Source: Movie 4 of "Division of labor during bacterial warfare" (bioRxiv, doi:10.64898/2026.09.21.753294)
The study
The authors use time-lapse microscopy, microfluidics and simulations to study how Escherichia coli makes and releases colicin E2, a plasmid-encoded DNA-cutting toxin that leaves the cell by lysis. Producers also carry an immunity protein.

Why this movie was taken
It follows toxin expression in attackers and the state of sensitive cells in one experiment. Ten growth chambers (two rows of five; 25 µm wide, 100 µm long, 1.4 µm high) each connect to a flow channel supplying fresh medium. Attackers (strain BZB1011 with the colicin E2 plasmid) have no constitutive label, so look grey or dark in phase contrast; green is PcolE2-GFP, reporting colicin promoter activity. Sensitive cells are red/maroon (mKate2) and carry a DNA damage reporter, PrecA-sCFP3A, whose display colour here is not stated; the origin of orange or yellow cells is unsure. Images every 3 min at 37 °C; each panel has its own clock, 0 to 729 min in the longest panels. Some panels are black by the end of the file. No scale bar is stated.

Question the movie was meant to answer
How do colicin expression and the fate of attackers relate to the fate of sensitive cells sharing their chamber, and how does each chamber's population change over time?

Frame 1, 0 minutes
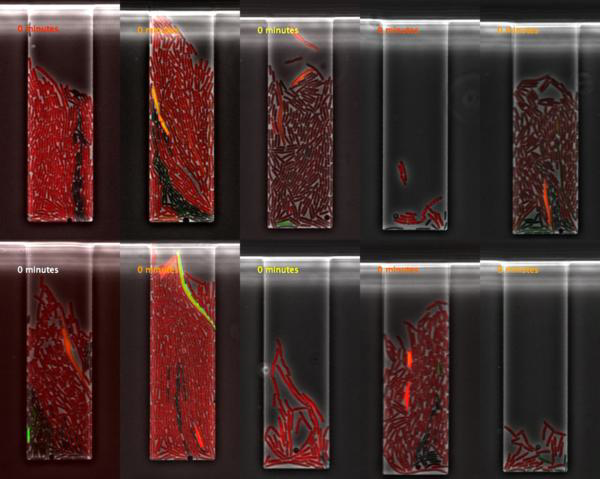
Two *E. coli* populations share dead-end chambers, fed from the open mouth, where growth pushes surplus cells into the flow. In colicin E2 producers, DNA damage activates RecA, which promotes LexA self-cleavage and derepresses the colicin operon. Usually only a minority switches on, and each must lyse to release toxin, so its death serves its immune kin. From other work, the toxin enters sensitive cells through BtuB and the Tol system and cuts DNA; the SOS response then blocks division, producing filaments. The movie tests how this costly release shapes both populations.

At the start, sensitive, mKate2-labelled cells dominate most chambers, many of them short rods packed in aligned files, as expected of active growth. Attackers form small patches or narrow columns, often at the closed end, where descendants are least likely to be expelled. Most show little PcolE2-GFP, but one short cell near the closed end of the lower-left chamber is strongly induced. A few very long, bright cells suggest blocked division, although their mixed signals leave identity and cause uncertain. Three chambers hold sparse populations, including elongated, bent sensitive cells, perhaps already damaged by colicin; sparse loading could explain the low numbers. No lysis can be judged from one frame.

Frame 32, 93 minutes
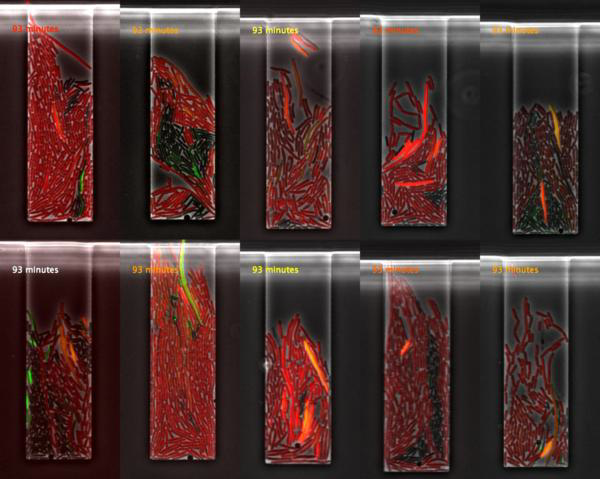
Colicin has already disabled sensitive cells in one chamber, while sensitive growth still outpaces it in others. In the third upper chamber, an induced attacker at the closed end is bright at 12 minutes and gone by 18, probably lysed. The nearest sensitive cells brighten within about 10 to 15 minutes, and the change spreads roughly 30 µm outward by about 90 minutes, with less and less rearrangement among them. This fits diffusing toxin, blocked growth and mKate2 that is no longer diluted.

The three sparse chambers refill largely with short rods, so most founders were viable. In the lower-right one, an attacker near the closed end is bright from about 40 to 75 minutes and collapses by 81; by 93 the sensitive pack has loosened. A mixed-signal filament beside it was visible before the collapse, so toxin from this cell's lysis cannot have started it.

In the densely packed lower-row chamber second from the left, a bright attacker breaks into spots from 63 to 75 minutes and is faint by 78, still enclosed by neighbours, which favours lysis over expulsion. In the second upper chamber, much of the outer sensitive mass leaves without brightening, a mechanical loss. Position matters too: growth carries some attacker columns toward the mouth, whereas the patch in the fourth lower chamber, rooted at the closed end, expands with little induction.

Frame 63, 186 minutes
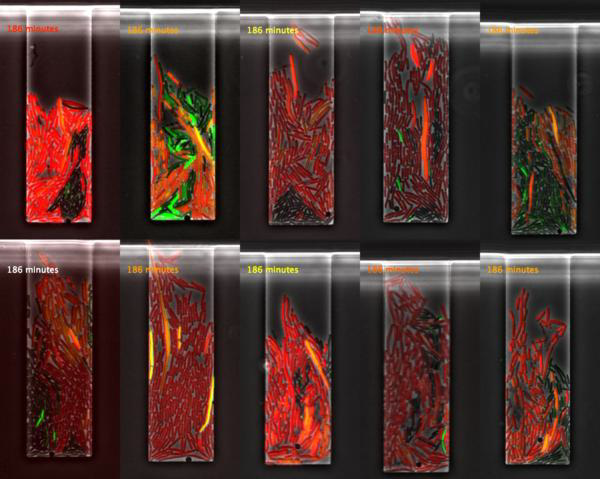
One or a few attackers can now disable an entire chamber, and several chambers respond in turn. In the upper-left chamber, the induced attacker near the closed end dims at 99 minutes and is gone by 105, probably by lysis. Sensitive cells beside the patch are brighter by 117, and the population climbs to nearly twice its starting signal by about 165. Their packing then barely changes while the attacker patch expands, suggesting that arrested cells stop diluting mKate2; in the study's companion competition movie, which shows PrecA separately, damaged populations gain PrecA and mKate2 together. In the lower-right chamber, where an induced attacker collapsed by 81 minutes, sensitive cells likewise hold their places from about 105 minutes and brighten.

In the second upper chamber, a bright attacker collapses to a compact spot between 123 and 126 minutes, and the spot lingers past 140. By 156 the sensitive cells' signal shifts and many attackers activate PcolE2. Known DNase-colicin autoinduction, in which toxin triggers SOS even in immune producers, could explain this; steady signal outside the chamber argues against a display change.

Below it, mixed signal spreads from about 93 minutes, roughly 20 to 30 minutes after an attacker broke up there. Many sensitive cells near the mouth elongate, but most are soon expelled by short rods growing behind them. Exposure near the outlet is therefore survivable for the population: growth flushes out damaged cells.

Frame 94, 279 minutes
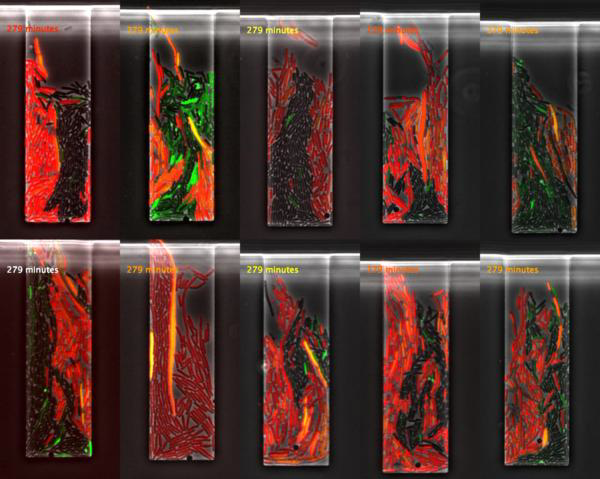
Poisoning now pays off for the attackers' kin: immune, mostly uninduced attackers keep dividing and take space that arrested sensitive cells no longer defend. In the upper-left chamber they widen into a solid column beside barely changing sensitive cells.

In the fourth upper chamber, an induced attacker at the closed end loses its signal between 183 and 189 minutes, probably by lysis. Sensitive cells in that corner brighten from about 195, those along the same wall from about 207 to 219, where another induced attacker is breaking up, and those on the far side only after about 240. This stepwise spread fits toxin from local sources. A second closed-end attacker, lost by 234, therefore adds toxin to neighbours already affected. The outer sensitive cells meanwhile thin toward the mouth.

Below, sensitive cells near the closed end brighten from about 183 to 189 minutes and most have by 240. An induced attacker there disappears between 201 and 207, too late to start this; one that fragmented in the same corner near 147 is the better candidate.

In the third upper chamber, an attacker wedge becomes a tall column with little PcolE2-GFP, splitting sensitive cells that had brightened earlier and scarcely grow now. Sensitive cells in the lower-left chamber brighten too.

Where no attackers are evident, in the second lower chamber, short sensitive rods keep growing; a gap opening at the closed end travels toward the mouth as cells refill behind it.

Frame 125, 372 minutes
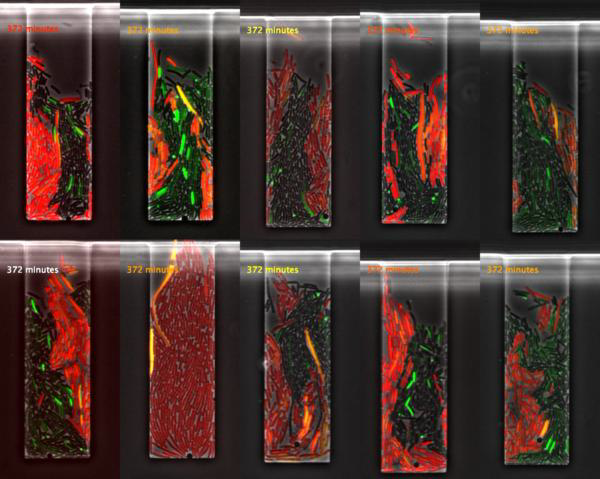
Immune attackers are now turning the sensitive cells' arrest into territory, while keeping lethal colicin expression to a minority. In the fourth upper chamber, attackers grow up from the closed end and split the enlarged sensitive cells into bright strips along the walls. In the fourth and fifth lower chambers, attackers also widen as sensitive cells disappear, probably because arrested cells are pushed out without being replaced.

Induction is now patchier. In the second upper chamber, the broad PcolE2-GFP of 279 minutes gives way to scattered bright cells among dim ones, consistent with a fading SOS pulse diluted by growth. In the third, neighbouring attackers switch on together by 357 minutes, and most of that group is gone by 372, through lysis or transport toward the mouth. Shared toxin exposure or common ancestry could synchronise them.

The second lower chamber, with no evident attackers, acts as a natural control: short sensitive rods fill it and push a long filament outward, though another stays at the wall.

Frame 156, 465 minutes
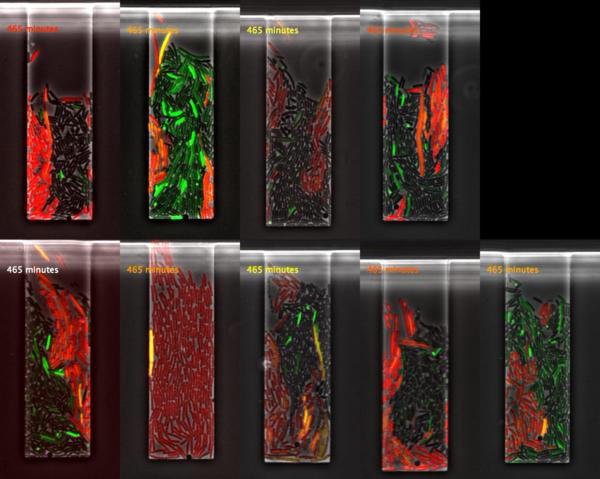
Colicin induction now returns as a second population-wide wave in the second upper chamber, so the fading pulse of 372 minutes was a pause. PcolE2-GFP climbs steadily from about 405 minutes, reaches most attackers by 450 and is higher still at 465, while sensitive cells survive mainly as strips along the walls. With few targets left, this probably reflects autoinduction by released toxin rather than a useful attack. Neighbouring sensitive cells do not brighten in step.

Other chambers show briefer bursts. In the fourth lower chamber, about ten scattered attackers brighten together at 411 to 420 minutes, shrink to compact spots between 423 and 441, and are nearly all gone by 450 while their kin stay packed around them, so a cohort probably lysed. In the fifth lower chamber, many attackers toward the mouth are bright by 441 minutes. In the fourth upper chamber, attackers beside a sensitive filament are bright at 435 minutes but absent by 450, probably lysed. Growing attackers there carry most of the left-wall sensitive cells toward the mouth, while the opposite block persists against its wall.

In the second lower chamber, short rods expel the long filament by 387 minutes; the filament at the wall barely changes, consistent with arrest. The fifth upper recording ends after 456 minutes, with attackers occupying most of that chamber.

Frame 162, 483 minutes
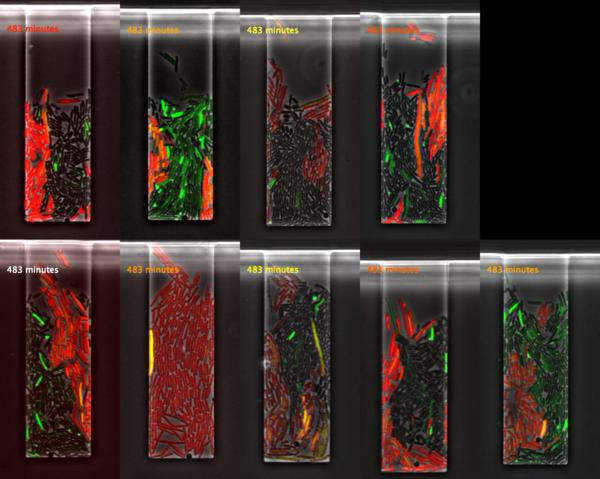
Colony mechanics now change the populations faster than colicin does. In the second upper chamber, the outer mass of attackers, many with high PcolE2-GFP, leaves between 480 and 483 minutes, together with the bright filament and sensitive cells along the wall. Intact attackers drift in the vacated space, so this is bulk detachment into the flow rather than mass lysis, although lysis may have loosened the pack. Induced attackers and sensitive strips deeper inside remain, so the induction wave persists there. Losses of bright cells near a mouth are therefore weak evidence of toxin release.

The attacker-free second lower chamber supports this: its outer layer thins by 474 minutes without colicin producers, then sensitive cells move back toward the mouth by 483. The wall filament remains unchanged, consistent with arrest.

In the fourth lower chamber, a few attackers near the wall newly induce, while most kin stay dim. Upper-left sensitive cells barely change, consistent with continued arrest.

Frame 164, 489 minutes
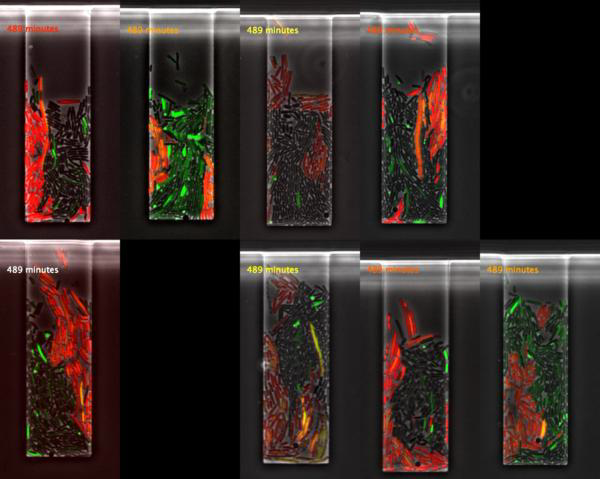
Colicin producers are again being lost one at a time, and a loss deep in the pack is stronger evidence of lysis than those near a mouth. In the lower-left chamber, a strongly induced attacker close to the closed end is gone by 486 minutes while its kin stay packed around it, so it probably lysed. Nearby sensitive cells show no clear response yet, as six minutes is short for SOS reporter output.

In the third lower chamber, a bright attacker shifts slightly toward the mouth and changes from a rod to a compact, irregular shape by 489 minutes, possibly early envelope failure, though tilting is possible. The second upper wave persists, with PcolE2-GFP still high but uneven.

In the upper-left chamber, sensitive cells slide outward along their wall, probably pushed passively.

The attacker-free recording ends after 483 minutes, removing the control comparison; its population did not die out.

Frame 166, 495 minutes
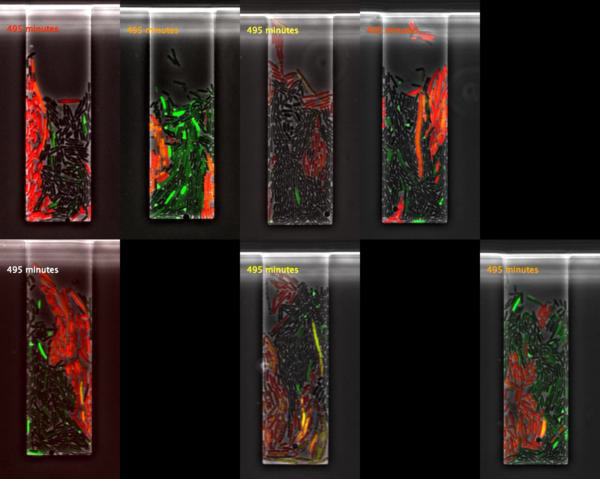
Colicin producers are probably completing lysis in the third lower chamber, which strengthens the suggestion of envelope failure at 489 minutes. Several strongly induced attackers in the outer pack reduce to compact spots by 492 minutes and are smaller and dimmer by 495, while their uninduced kin keep their rod shape. A failing envelope would let GFP escape. Tilting or transport near the mouth could mimic this, and any released toxin there would partly wash away. The mixed-signal filament beside them is unchanged.

In the third upper chamber, a small induced attacker deep along the wall is gone by 492 minutes, probably lysed. Attackers there advance toward the mouth while the sensitive cells ahead of them stretch into a thin file leading to the channel, so displacement is visibly removing them. Upper-left sensitive cells likewise slide farther outward.

PcolE2-GFP stays high but patchy in the second upper chamber. The fourth lower recording ends after 492 minutes, with attackers holding its core and sensitive cells remaining at its edges.

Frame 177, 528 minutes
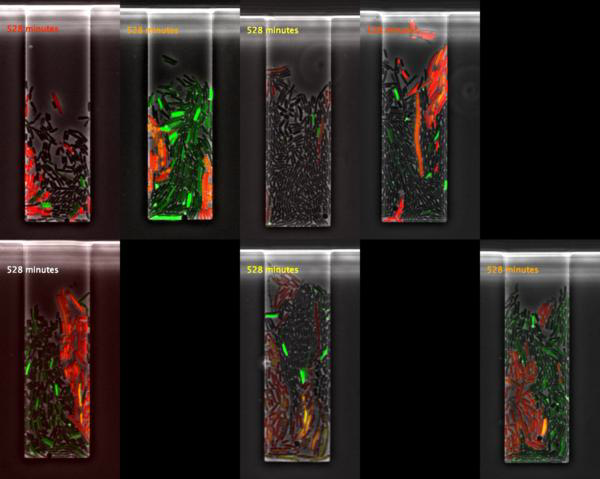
Growing attackers, aided by loosening of the packs, are now clearing sensitive cells from two chambers. In the upper-left, the sensitive strip slides outward, then most of it leaves between 504 and 513 minutes; attackers loosen and thin soon afterward, so the flow probably strips both populations and leaves a sensitive remnant at the closed end. In the third upper chamber, the sensitive patch is squeezed along the wall and nearly eliminated. The fourth upper wall block, earlier called wedged, is also creeping outward.

In the third lower chamber, the mixed-signal filament is bright at 498 minutes, dim at 501 and by 504 has lost the component shared with the GFP display and about half of its mKate2. Its body stays in place and fades slowly, so it was not expelled, and the loss is too quick for dilution by growth. Sudden envelope failure is likely, although why some mKate2 stays is unclear. Several attackers near its deep end, faintly induced beforehand, brighten afterward.

In the lower-left chamber, strongly induced attackers disappear by 501 to 504 minutes, then moderate PcolE2-GFP spreads among kin by 528, consistent with autoinduction by released toxin. Second upper induction persists and now includes attackers along the closed end. The fifth lower sensitive block barely changes, consistent with arrest.

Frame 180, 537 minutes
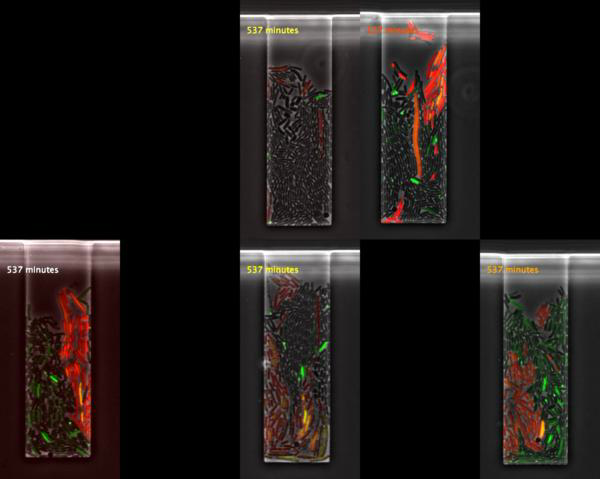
Colicin expression stays a minority, staggered response among attackers, even where most of the pack is weakly active. In the fifth lower chamber, several attackers beside the sensitive block, toward the closed end, brighten by 534 minutes and stay bright at 537, a small cluster that probably shares toxin exposure or ancestry. The sensitive block barely changes, as expected of already arrested cells. In the lower-left chamber, an induced attacker at the side wall is lost by 534 minutes, probably by lysis, and the moderate induction among its kin has not intensified, so any autoinduction there remains limited.

In the third lower chamber, some bright attackers shrink or dim, again consistent with envelope failure. In the third upper chamber, an induced attacker instead rides outward to the edge of the pack, where toxin would largely wash away.

The upper-left and second upper recordings end after 528 and 534 minutes, with attackers predominating and sensitive remnants still present, so clearance was incomplete.

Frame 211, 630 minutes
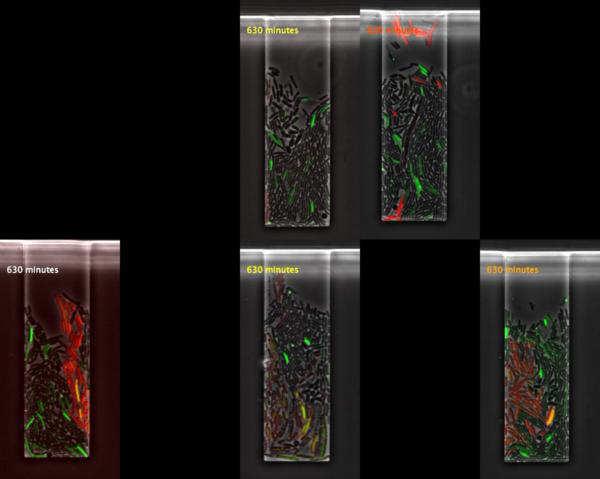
Arrested sensitive cells are now lost in two ways: by envelope failure and by displacement. In the fourth upper chamber, the long central filament is still bright at 564 minutes, loses most of its signal within the next three minutes and remains as a dark body among the attackers. Its sensitive neighbours stay bright, so it probably leaked its cytoplasm abruptly, as the third lower filament did, perhaps as a late result of DNA damage. The wall block instead slides outward intact, breaks up around 600 minutes as the advancing pack drives it into the mouth, and has mostly left by 630, with fragments caught at the mouth and a remnant at the closed end.

With few targets left, PcolE2-GFP still rises: long attackers brighten there, and scattered induction appears from 567 minutes in the third upper chamber, now almost free of sensitive cells. Sensitive neighbours are therefore not needed locally; spontaneous SOS or autoinduction is likely.

In the lower-left chamber, attackers squeeze the sensitive strip. The fifth lower block persists, while its outlying sensitive patch is carried to the mouth and lost.

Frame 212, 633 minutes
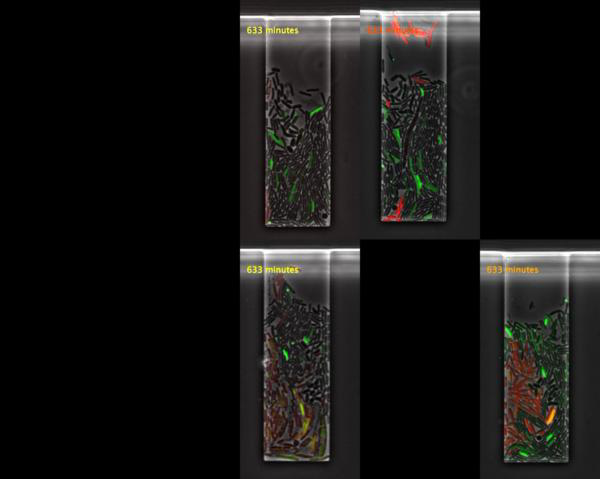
Over these three minutes, colony mechanics rather than colicin release account for most of the visible change. In the fourth upper chamber, a PcolE2-bright attacker at the outer edge of the pack disappears along with a nearby sensitive cell. Their joint loss points to stripping by flow, although lysis of the attacker cannot be excluded. Sensitive fragments still cling together at the mouth, and the remnant at the closed end stays put. In the third upper chamber, loosely packed outer attackers shift, and one induced cell appears to tilt as the pack moves.

Deeper inside, PcolE2-GFP remains confined to scattered attackers, with no clear new lysis. The fifth lower sensitive block and its swollen mixed-signal cell barely change, consistent with continued arrest.

The lower-left recording ends after 630 minutes, with attackers predominating but a wall strip of sensitive cells, including mixed-signal ones, still present. Its later disappearance is therefore not clearance, and the strip's fate is unknown.

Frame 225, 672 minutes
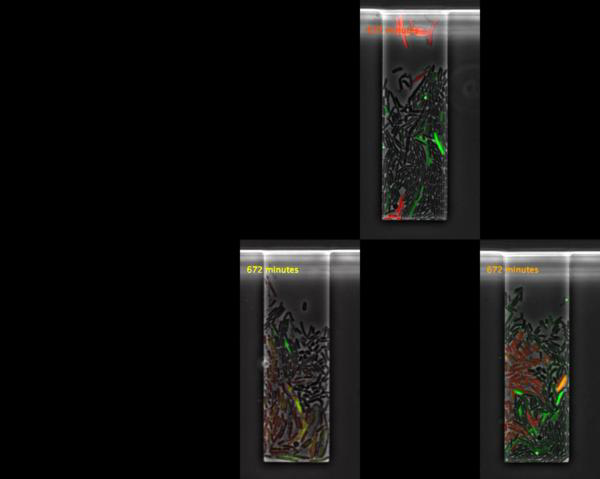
Growing attackers now split the fifth lower sensitive block, which earlier barely changed: dividing producers push in near the closed end, separating an outer mass from a remnant behind. The swollen mixed-signal cell rides outward along the opposite wall without obvious growth or division. Arrest therefore leaves sensitive cells in place only until their neighbours push them.

Producers in the fourth upper chamber are probably lysing in a loose cluster. A strongly induced attacker at the left wall, deep in the pack, is bright at 654 minutes and gone by 660. Over the same interval, one nearer the outer edge collapses to a small bright spot that persists, perhaps GFP trapped in cell remains. Others stay bright, and most kin stay uninduced and densely packed, so these losses barely cost the population. The sensitive remnant at the closed end is unchanged.

In the third lower chamber, paired bright attackers reduce to one by 666 minutes, through lysis or transport. The third upper recording ends after 633 minutes, with attackers predominating.

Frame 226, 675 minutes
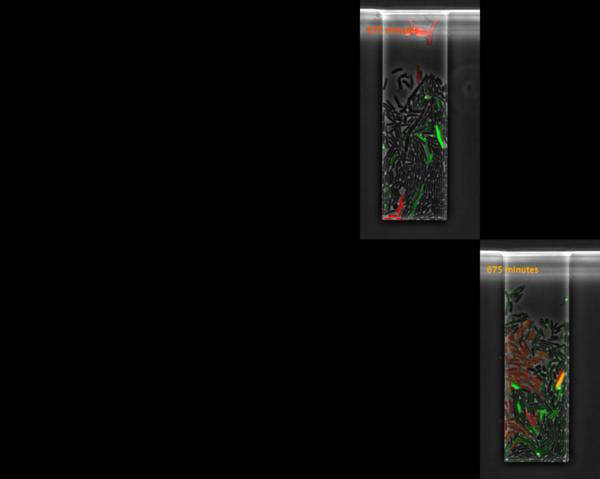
Growth pressure and flow again move cells faster than colicin kills them. In the fourth upper chamber, the outer attackers loosen and rearrange: some along the left wall are lost, including a moderately PcolE2-active cell, while a bright attacker at the opposite wall rides outward intact. Because these cells leave together, stripping by flow is more likely than lysis. Part of the sensitive clump at the mouth also washes away, but the remnant wedged at the closed end stays put.

In the fifth lower chamber, the outer sensitive mass slides toward the mouth as attackers fill the space behind it. The mixed-signal cell moves outward too, and the strongly induced attacker beside it becomes a short bright body, through tilting, overlap or early envelope failure.

The third lower recording ends after 672 minutes with attackers densest toward the mouth but many sensitive and mixed-signal cells, some filamentous, still deeper inside. Clearance there was incomplete, and the blank panel does not mean death.

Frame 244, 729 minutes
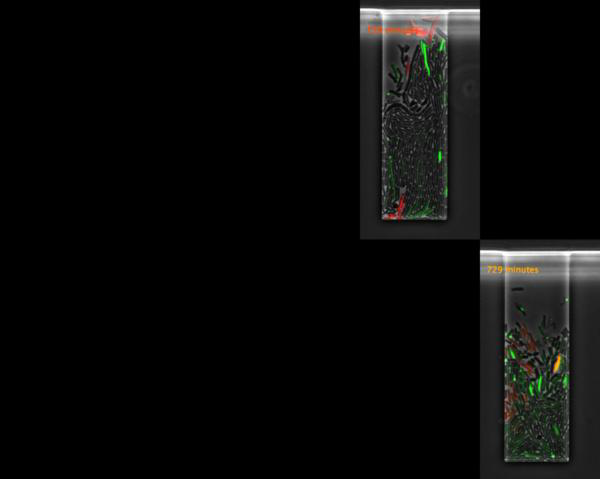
Attackers complete most of the takeover of the fifth lower chamber by growth and ejection rather than by visible killing. Producers filling the closed end push the sensitive mass toward the mouth, narrowing it into a strand that nears the outlet by about 705 to 711 minutes. Its leading cells trail into the channel at 720 and are gone by 723, and outer attackers leave as well, so flow stripped both. Scattered sensitive cells remain mid-chamber and along the wall. The mixed-signal cell hardly moves while neighbours pass it, consistent with arrest and wedging. The bright body beside it is gone by 684 minutes, favouring lysis over tilting.

In the fourth upper chamber, uninduced attackers pack into ordered files that advance toward the mouth, carrying PcolE2-bright kin outward. One at the left wall is an intact rod at 711 minutes, breaks up at 714 and is only a small spot at the same place by 717, so it probably lysed rather than being stripped. The sensitive remnant at the closed end survives displacement, but without visible regrowth. Immune kin thus inherit the space while a minority pays for colicin.

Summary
A minority of immune attackers switches on PcolE2 and probably lyses, disabling sensitive cells while mostly uninduced kin take the space by growing. At 0 minutes sensitive cells dominate most chambers. In the third upper chamber, an induced attacker at the closed end is gone by 18 minutes, and sensitive cells brighten outward from that end until about 90. In the upper-left chamber, an induced attacker is gone by 105 minutes; sensitive cells beside it are brighter by 117, the population reaches a plateau near 165 and its packing then barely changes, consistent with colicin DNA damage and SOS arrest. From about 186 to 372 minutes, attackers in several chambers widen from the closed end into columns. In the second upper chamber, PcolE2-GFP spreads through attackers from about 150 to 279 minutes, becomes patchy by 372 and climbs again from about 405. Later losses of sensitive cells are largely mechanical: attackers squeeze them outward and flow strips them, around 504–513 minutes in the upper-left chamber, 591–630 in the fourth upper and 711–729 in the fifth lower. In the second lower chamber, once attackers are no longer evident, sensitive rods keep growing until recording ends after 483 minutes. Recordings stop at different times, the fourth upper last at 774 minutes after much of its outer pack leaves between about 747 and 765. Remnants persist in several, so clearance is generally incomplete.

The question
The movie answers this partly. It clearly shows population change: sensitive majorities (0 minutes) give way to expanding attackers (372, 495) and, in the two longest recordings, to near-complete attacker takeover (630, 729). Bright attackers vanish deep inside packs, probably by lysis, and nearby sensitive cells begin to change about 10–20 minutes later in the clearest cases: the third upper chamber from 18 minutes, the upper-left from 105 and the fourth upper from 186. The response starts near the lost cell and spreads. Steady signal outside the chambers argues against display scaling. Causation is still inferred: toxin is invisible, three-minute sampling misses lysis itself, several attackers may contribute, and cells near mouths may simply be expelled. Brightening probably reports undiluted mKate2 in arrested cells, since PrecA and mKate2 rise together in the companion competition movie, but the unstated PrecA colour here prevents a firm reading of DNA damage. Brightening also precedes loss by hours, so arrest cannot be equated with death.

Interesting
First, attackers induce together: in the second upper chamber (150–279 and 405–534 minutes), the second time with few targets left, and as a cohort in the fourth lower chamber that brightens at 411–420 and is nearly all gone by 450. This could be autoinduction by released colicin, a self-imposed cost. I am moderately confident; a plasmid whose colicin lacks DNase activity, or purified toxin added to reporter-only immune cells, would test it.

Second, position may decide the contest. The second lower chamber's attackers began mid-chamber and were lost, while sensitive rods growing behind damaged cells flushed them out (about 102–387 minutes); attackers rooted at closed ends often expanded. Confidence is low, because this is one chamber. Seeding attackers at controlled depths, with and without colicin, would test it.

Third, two bright filaments lose most of their signal within three to six minutes (498–504 in the third lower chamber, 564–567 in the fourth upper) but leave a body in place, while sensitive neighbours stay bright. Late, abrupt envelope failure after prolonged arrest is likely, though not certain. A membrane-impermeant DNA dye would test it, and a toxin-free washout would show whether persistent remnants can still divide.

